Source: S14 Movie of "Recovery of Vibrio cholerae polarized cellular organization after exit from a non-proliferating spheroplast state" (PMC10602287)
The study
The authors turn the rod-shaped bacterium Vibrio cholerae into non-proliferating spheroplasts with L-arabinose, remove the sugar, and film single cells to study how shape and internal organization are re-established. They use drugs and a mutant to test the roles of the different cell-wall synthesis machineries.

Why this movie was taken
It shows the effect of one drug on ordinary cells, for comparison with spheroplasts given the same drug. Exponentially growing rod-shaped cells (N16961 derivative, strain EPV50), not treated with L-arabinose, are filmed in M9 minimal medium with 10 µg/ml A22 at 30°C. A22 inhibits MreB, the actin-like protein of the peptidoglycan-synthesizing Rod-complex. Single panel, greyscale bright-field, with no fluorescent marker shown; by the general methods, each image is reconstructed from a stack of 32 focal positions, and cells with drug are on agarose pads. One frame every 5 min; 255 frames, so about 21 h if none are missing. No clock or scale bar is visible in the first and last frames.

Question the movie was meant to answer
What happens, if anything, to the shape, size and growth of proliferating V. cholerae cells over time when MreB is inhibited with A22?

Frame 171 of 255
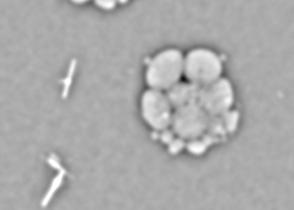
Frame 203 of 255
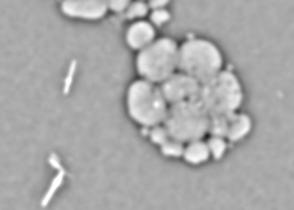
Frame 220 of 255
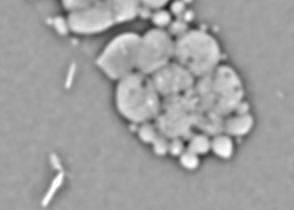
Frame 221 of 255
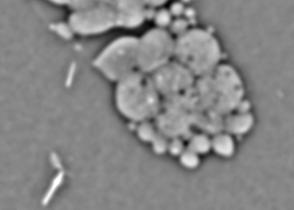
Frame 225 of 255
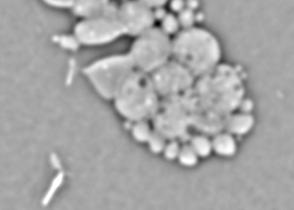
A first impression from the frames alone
The extruded body appears where a minicell-like bead had sat for hours, so an unsealed neck or division scar may be the failure site. Seen: this cell sets off a small bead by about frame 86-87, and a bead stays on the same flank with almost no growth through frame 196 (975 min). At frames 201-203 a round body appears at that spot, the bead is no longer distinct there, and the parent loses area while the body grows. Inference: the bead may never have been sealed off, and a narrow neck may have opened so that turgor drove contents into it. Alternatively, the old division site may be a weak patch that herniated beside the bead. Either would link misplaced, incomplete division under MreB inhibition to a much later envelope failure. A chance match of positions is possible because beads can slide along cell surfaces.

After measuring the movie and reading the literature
Loose mini-cell slides away before giant cell herniates
One giant drug-treated cholera cell suddenly pushes out a large bleb near where a tiny bead had rested, but tracking shows the bead had slid off its birth site six hours earlier and moved again just before the bleb appeared, so the bead's neck was probably not the point of failure.

The first reader saw one giant A22-treated cell push out a round body where a small bead had rested for hours, and proposed that the bead's unsealed neck or the old division scar gave way. The claim needs cytoplasmic continuity or a septum label, neither of which this bright-field movie can supply; I tested instead whether the bead stayed put. There is one extrusion with a clear parent.

That extrusion is real. The body is absent at frame 201 and present at 202, and it fills while the parent loses 27% of its area and dims; the companion cell does not shrink. No splice or repeated frame falls here. The bead is real too, pinched off the lower-left tip at about frames 80-86.

The link is not supported. At frames 128-130, six hours earlier, the bead left its birth pole and slid 16 px in 10 minutes while the parent's long axis changed little. A wall-bound neck should not travel like that (inference). At 199-201 it moved again, from 159 to 126 to 113 degrees around the parent. Only then did the body appear, at 131 degrees, 86 degrees from the birth pole. From 203 a free bead wanders beyond the body; when isolated, its brightness (86-108) matches the earlier bead (81-100) and not the right-hand bead (48-61), and the other nearby beads are still in place. Both tracked beads hop, 2 of 2; the right one moved about 15 px at 195-196 with nothing erupting behind it.

Against this reading: at frame 202 the bead is faint by eye and missed by the detector, the implied 44 px jump exceeds its other steps, and its peak at 206 is brighter than before. So identity is inferred, and I leave 8% for the bead having inflated. The exit is also truly close, 29 degrees from the resting place; chance gives roughly 18-39%, since the exposed surface could not be measured well.

Elsewhere, 0 of 4 movies show extrusion at a bead; one cefsulodin-treated cell extrudes with none present. None is an A22 replicate.

The source reports swelling until lysis for A22 and random blebs for cefsulodin; Figs 1, 2 and S2 do not show this experiment. Blebs that grow as V. cholerae shrinks are published for penicillin. What is left is a single late herniation of a familiar kind; its cause, including contact with the neighbouring colony, is untested.

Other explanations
1. The bead itself opened and inflated (first reader; about 8%). For: at 201 the bead lies about 8 px from the body's centre at 202, and it is not firmly detected at 202. Against: it had already slid off its birth site, and a bead matching it when isolated is seen at 205-206 with no other source found.

2. The old division scar herniated beside the bead (first reader; about 4%). For: V. cholerae blebs on penicillin usually start at midcell (PMC4401780). Against: this bead's scar should be at the birth pole, 86 deg away. A different, older, unseen scar is not excluded.

3. Contact with the neighbouring colony triggered or placed the rupture (about 15%; compatible with the best explanation, so shares do not add to 100). For: a neighbour cell and the bead touch the parent at 201; a second round body appears at 235-238 where the colonies meet. Against: 2 events only, the second with unclear source, no force measured.

4. The body came from the neighbour (below 2%): the parent shrinks and dims as the body fills.

5. Splice or repeated frame (below 1%): frames 199-206 are continuous.

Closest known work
Nearest: PMC4401780 (opened, passages). V. cholerae on penicillin G blebs, mostly from midcell, about 3% nearer the poles; the rest of the cell shrinks as the bleb grows, and blebs lack the wall label. Same: species, and a bleb that fills while its parent shrinks. Differs: drug, rods instead of giant cells, hours earlier.

PMC8372035 (opened, passages): E. coli bulges within seconds on cephalexin, swells over minutes and lyses, modelled as a hole in the wall; it cites A22 as weakening the wall with eventual lysis. Differs: species and drug.

PMC10602287 (source, opened): random-position blebs with cefsulodin.

PMC6147132 and PMC11222570: seen in search only, not opened.

Left as new: only that one A22 giant herniated late instead of simply bursting, n = 1. No paper found in these searches ties a minicell neck to a later herniation, and these pixels do not support that link.

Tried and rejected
First automatic bead track locked onto the parent's bright edge before 129, and for the right bead onto the cell before 135; a second lost the bead at 129 and locked onto the parent after 164. Those segments were rejected and a stitched track used. Ray test for exposed surface failed and is used only as a ceiling. The first free-bead detector returned many false peaks inside the colony; the restricted one still does, so positions were matched to the images. It missed the bead at 202 and 207; its printout was cut off from 208. Rotation of the parent was rejected from its long-axis angle. S15 frames 134-135: one cell becomes debris with no herniation stage at 5-min sampling. The second round body, 235-238, has no resolvable source or bead.

